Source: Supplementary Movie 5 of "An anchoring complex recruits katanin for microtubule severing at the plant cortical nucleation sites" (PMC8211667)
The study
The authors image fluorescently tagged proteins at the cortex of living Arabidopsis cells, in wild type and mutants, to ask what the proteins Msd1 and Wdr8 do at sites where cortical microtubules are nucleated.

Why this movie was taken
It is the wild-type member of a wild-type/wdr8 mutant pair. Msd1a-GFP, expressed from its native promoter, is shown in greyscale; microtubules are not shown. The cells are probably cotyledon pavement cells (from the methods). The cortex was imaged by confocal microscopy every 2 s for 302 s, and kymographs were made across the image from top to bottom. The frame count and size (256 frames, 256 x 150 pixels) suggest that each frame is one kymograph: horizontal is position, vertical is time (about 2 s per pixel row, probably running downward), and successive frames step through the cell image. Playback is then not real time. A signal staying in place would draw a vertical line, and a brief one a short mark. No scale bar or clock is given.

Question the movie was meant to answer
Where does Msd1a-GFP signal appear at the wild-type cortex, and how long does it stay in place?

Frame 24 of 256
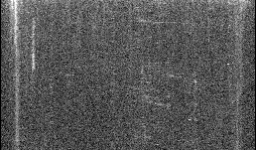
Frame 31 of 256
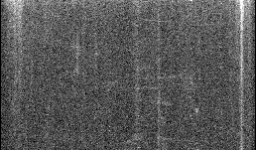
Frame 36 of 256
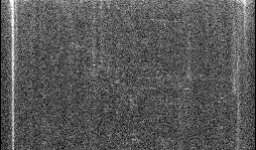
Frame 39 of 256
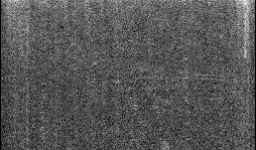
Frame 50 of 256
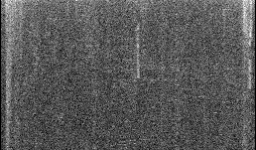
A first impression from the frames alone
Many Msd1a clusters load gradually, are brightest late in the visit, then vanish abruptly. Seen: in several strips the stationary Msd1a signal starts weak, strengthens, and ends sharply near its brightest point. In frame 124 it builds from about 105 s and is lost near 188 s. In frame 168 it builds from about 75 s and is lost near 140 s. In frame 212 it builds from about 25 s and is lost near 107 s. Frame 103 has a weak lead-in and frame 24 brightens late. This runs against the general bleaching. The notes stress all-or-none arrival and loss, but not this asymmetry. Known: Msd1-Wdr8 recruits katanin to release the daughter. Inference: release may be triggered once enough Msd1a-Wdr8 has accumulated, with the abrupt end marking severing. Visits with level brightness also occur (frames 44, 66), so there may be two classes. A punctum creeping to the centre of a strip would also brighten.

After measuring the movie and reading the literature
Msd1a clusters tend to load slower than they leave
In one leaf cell, clusters of the protein Msd1a tended to build up more slowly than they disappeared (13 of 22), but only 9 of 22 were clearly brighter late, so the idea that a full load triggers release is not supported.

Tests this idea most needs could not be run: Msd1a followed with katanin and microtubules over many events, and in a katanin mutant. What follows concerns one Msd1a cell, one Wdr8 cell and three single events.

Msd1a, with Wdr8, sits on gamma-tubulin complexes that nucleate new microtubules and recruits katanin, which cuts the daughter free. The first reader saw Msd1a puncta strengthen and vanish, and proposed that release fires once enough complex has gathered.

The kymographs restack into the original time-lapse, matching Supplementary Fig. 3a, so whole spots could be measured. Three of seven cited frames hold up: 124, 168 and 212 gain about two to four-fold and vanish near their brightest. Frames 103 and 175 fit in part; 22 and 24 do not.

Across 22 clean visits the rise is longer than the fall in 13 and shorter in 7, medians 12 s and 4 s (p=0.04); a cruder measure gives 15 of 22, p=0.07. Brightest-late is not the rule: nine brighten, four dim, nine do neither. Overlapping neighbours go opposite ways, drift is at most 0.1 px, and width is unrelated to brightening, so global focus is not the cause. Bleach correction leans upward without settling it (13 of 22, p=0.06).

Other movies agree on the edges. In the Wdr8-GFP cell 11 of 15 visits rise more slowly than they fall (p=0.06), 13 of 15 by the step measure, and 13 of 15 are higher at loss than at onset; but spots narrow as they brighten, so local focus may help. In Movie 9 (one event) MZT1 is near full on arrival, Msd1a climbs over about 15 s, and both go between the same two frames. In Movies 1 and 3 (one event each) loss coincides with daughter release.

The threshold reading is not supported. Level at loss varies more than peak level and is unrelated to visit length, and in Movie 1 Msd1a had declined by about a third before release. A simpler inference is progressive recruitment to an existing nucleation complex, then joint departure. In Movie 5 no link to severing can be seen, and only 47.4% of Msd1a particles in the paper were at nucleation sites.

The paper already gives Msd1a's lag, its joint loss with MZT1, and gradual pre-release accumulation for katanin. It does not plot Msd1a or Wdr8 intensity in the figures viewed. The remaining novelty is small: a marginal load-and-loss asymmetry in one cell.

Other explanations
1. Creep between strips: may explain frames 22 and 24, whose whole-spot flux is not late-peaked, but not 124, 168 and 212. As main cause about 5%. Three of 22 spots move 1.5 px or more or nearly so (y135 x217, y150 x222, y25 x32).
2. Global focus or drift: shift at most 0.1 px and overlapping neighbours go opposite ways. About 3%. Local depth change per spot is not excluded; in Movie 7 peak brightening goes with narrowing (rho -0.65, p=0.009). About 15%, higher for the Wdr8 late rise.
3. Bleaching hides a general late rise: corrected median +0.07, 13 of 22, p=0.06. About 25%.
4. Two classes, loaders and flat: late-early change runs from -10.9 to +12.1 SE with 9 neither way; bimodality was not formally tested. About 15%.
5. Threshold-triggered release: under 10%.
6. A common event near 158 s ending four visits: simulation p=0.79.
These overlap and do not sum to one.

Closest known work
Nearest: PMC8211667, the source paper (opened). Same sites; it gives katanin's gradual accumulation with a pre-release peak, Msd1a's lag behind MZT1, and joint loss. Left as new: only the Msd1a and Wdr8 intensity profiles, from one cell each. PMC10095862 (opened): review stating that several katanin hexamers accumulate before breakage and that Msd1-Wdr8 stabilises, then recruits katanin; the passages read give no Msd1 kinetics. PMC5443160, PMC3212562, PMC8997944, PMC5253655: abstracts or openings only; katanin mutants, nucleation at cell edges, vertebrate SSX2IP/WDR8; no load-and-loss profile seen there.

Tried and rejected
Late v early thirds over all 42 complete tracks: median -0.01, 19 of 42 positive. In the middle length class only 1 of 8 was brighter late (p=0.07). Threshold by level spread and visit length: no support. Clustered losses near 158 s: chance, p=0.79. Movie 6 as a kinetic control: its tracks are faint mottling found at a noise-scaled threshold, so unusable. First edge fit had unequal search limits; repeated with symmetric ones. Not run: katanin movies (movie limit reached), more cells (not supplied).

